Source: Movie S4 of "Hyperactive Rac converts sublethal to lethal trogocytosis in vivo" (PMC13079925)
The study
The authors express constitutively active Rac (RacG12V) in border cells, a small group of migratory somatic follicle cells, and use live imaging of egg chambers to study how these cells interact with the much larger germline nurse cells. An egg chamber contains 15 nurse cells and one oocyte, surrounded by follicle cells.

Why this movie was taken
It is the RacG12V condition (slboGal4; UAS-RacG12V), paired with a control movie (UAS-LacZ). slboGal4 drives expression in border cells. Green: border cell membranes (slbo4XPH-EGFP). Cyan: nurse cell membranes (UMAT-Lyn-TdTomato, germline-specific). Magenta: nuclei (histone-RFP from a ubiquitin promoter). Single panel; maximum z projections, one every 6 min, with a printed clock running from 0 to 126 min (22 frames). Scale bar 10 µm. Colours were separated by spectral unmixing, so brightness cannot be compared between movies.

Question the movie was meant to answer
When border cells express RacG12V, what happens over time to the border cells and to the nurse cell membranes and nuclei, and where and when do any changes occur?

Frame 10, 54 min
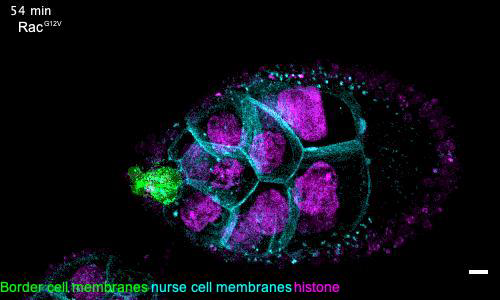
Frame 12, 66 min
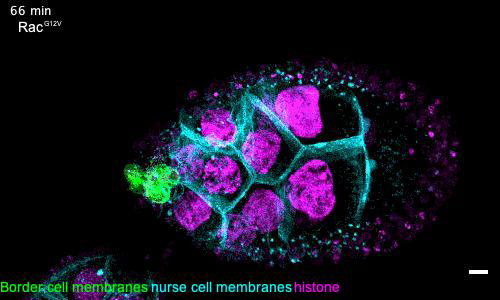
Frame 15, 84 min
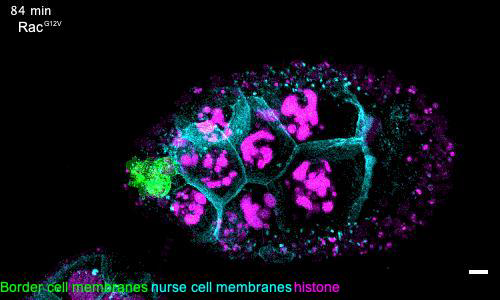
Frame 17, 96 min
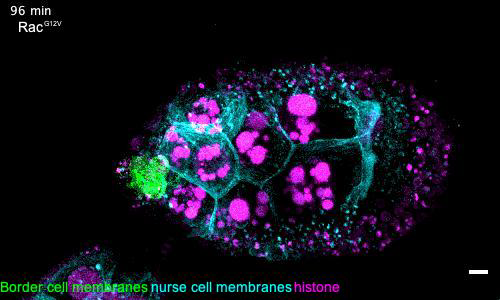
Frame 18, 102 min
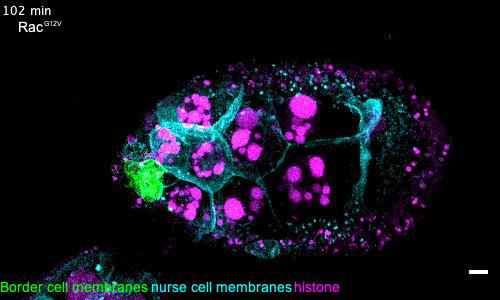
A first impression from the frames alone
Nurse cells that do not express RacG12V undergo near-synchronous nuclear collapse, while the border cells stay at the tip and stay intact. Seen: histone signal brightens at about 60-66 min. Nearly all visible nurse cell nuclei pit and break into clumps by 72-84 min, then round into balls by about 96-102 min. This includes nuclei more than half a chamber length from the border cells. The border cell cluster remains a bright, coherent mass to the end. Known: slboGal4 is not a germline driver, and nurse cells share cytoplasm through ring canals. Inference: a signal or stress passes from soma to germline and then spreads through the cyst or acts on the whole chamber. The cells expressing active Rac appear resistant to it. The synchrony argues against nurse cells being killed one at a time by contact.

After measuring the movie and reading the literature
Egg support cells die nearly together
When a few border cells at one end of a fly egg chamber carry overactive Rac, all eight nurse-cell nuclei that could be followed clumped and broke up within about 10 to 17 minutes of one another; the paper already shows this same movie and calls the death 'synchronous'.

In this movie a few border cells express overactive Rac and stay at the front of the egg chamber while the nurse cells behind them die. The observation holds: 8 of 8 nurse nuclei that could be followed pit, clump and round up between about 60 and 96 min. Histone signal brightens at 60-66 min with no such step in the neighbouring chamber. The LacZ control does not clump. The border cells remain a green mass, reshaped but present, to the last frame.

'Near-synchronous' needs numbers. Onset spans 10.5-16.6 min, depending on settings. One nucleus, nearest the border cells, makes most of that; the other seven fall within 5.9-8.1 min, or up to 11.6 min with a smaller window. I first saw a front-to-back trend. It failed its check: far nuclei are also the large ones, in exactly the same rank order, and without the two end nuclei the trend runs from negative to perfect as settings change. I do not claim it.

Tight timing is not general. In S7 a nucleus touching the border cells is still unclumped when two others have clumped. In S11 a posterior nucleus goes about 20 min before an anterior one. In S9 nuclear GFP is lost from posterior to anterior over about 10 min.

The interpretation is partly right. Death triggered from the soma and spreading through the germline is the paper's own conclusion, with cleaved caspase and inhibitor evidence. Three parts go too far. Synchrony does not exclude contact as the trigger; it argues only against each nurse cell being killed by separate contact, and the paper describes chambers where collapse began in a cell interacting with a border cell. Resistance of border cells is untested: a persisting membrane signal is not a survival assay. And border cells are not the only possible source, since the driver is on in some posterior follicle cells, where caspase is active before germline death. Passage through ring canals is inference in both readings.

The paper prints this movie as Fig. 3B, calls it synchronous, and counts synchronous and asynchronous chambers in Fig. 3F. Synchronous germline collapse was also known from starvation. The finding is real, ordinary for this paper and already in print. Faster imaging of several chambers, with onset plotted against ring-canal distance and nuclear size separately, would tell a fast wave from true synchrony.

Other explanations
1. Whole-chamber stress (shrinkage or deformation) reaching all nuclei, about 25%, compatible with the main explanation: the paper finds shrinkage before condensation; against it as the sole cause, S7, S9 and S11 are staggered. 2. A second Rac source at the posterior, about 30% as contributor: slboGal4 is on in some posterior follicle cells, with cDcp-1 there before germline death (Fig. S5; drawn in Fig. 8); posterior-first S9 and S11 would fit. Not tested in S4, where no green posterior cell was examined. 3. Phototoxicity or culture decay alone, about 3%: 0 of 9 LacZ chambers. 4. Display, bleaching or unmixing artefact, about 1%: shapes change and the neighbour has no step. 5. Separate contact killing of every nurse cell, about 5%: distant nuclei collapse in S4. Contact as a trigger followed by spread remains open and is what the paper proposes. 6. RacG12V in the germline, about 2%: slboGal4 is not a germline driver (established knowledge).

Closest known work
PMC13079925 (source, opened): same movie and same main reading; it names contact as a trigger and reports asynchronous chambers, which the first reader's argument missed. PMC8228772 (review, opened): starvation death in mid-oogenesis is synchronous through the whole germline and needs Dcp-1; same nuclear picture, different trigger. PMC12707272 (preprint) and PMC13143007 (commentary): tried, not openly readable. Left as new: only the spread of onset times inside this chamber (10.5-16.6 min, mostly one nucleus), which is a refinement.

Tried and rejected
A front-to-back wave in S4: failed its check, since size and distance rank identically and partial correlation is undefined. Brightness drift: rejected. Core-CV onset: missed nucleus B and gave a false onset for C, replaced by dark fraction. In the first dark-fraction run, C had no half-rise because it began above threshold. Chamber-edge position for border cells: failed, debris moved the edge. Follicle nuclear change: rim spots peak at 16 in S4 but also rise from 0 to 5 in LacZ; not claimed. Border-cell resistance: dropped, no death marker.

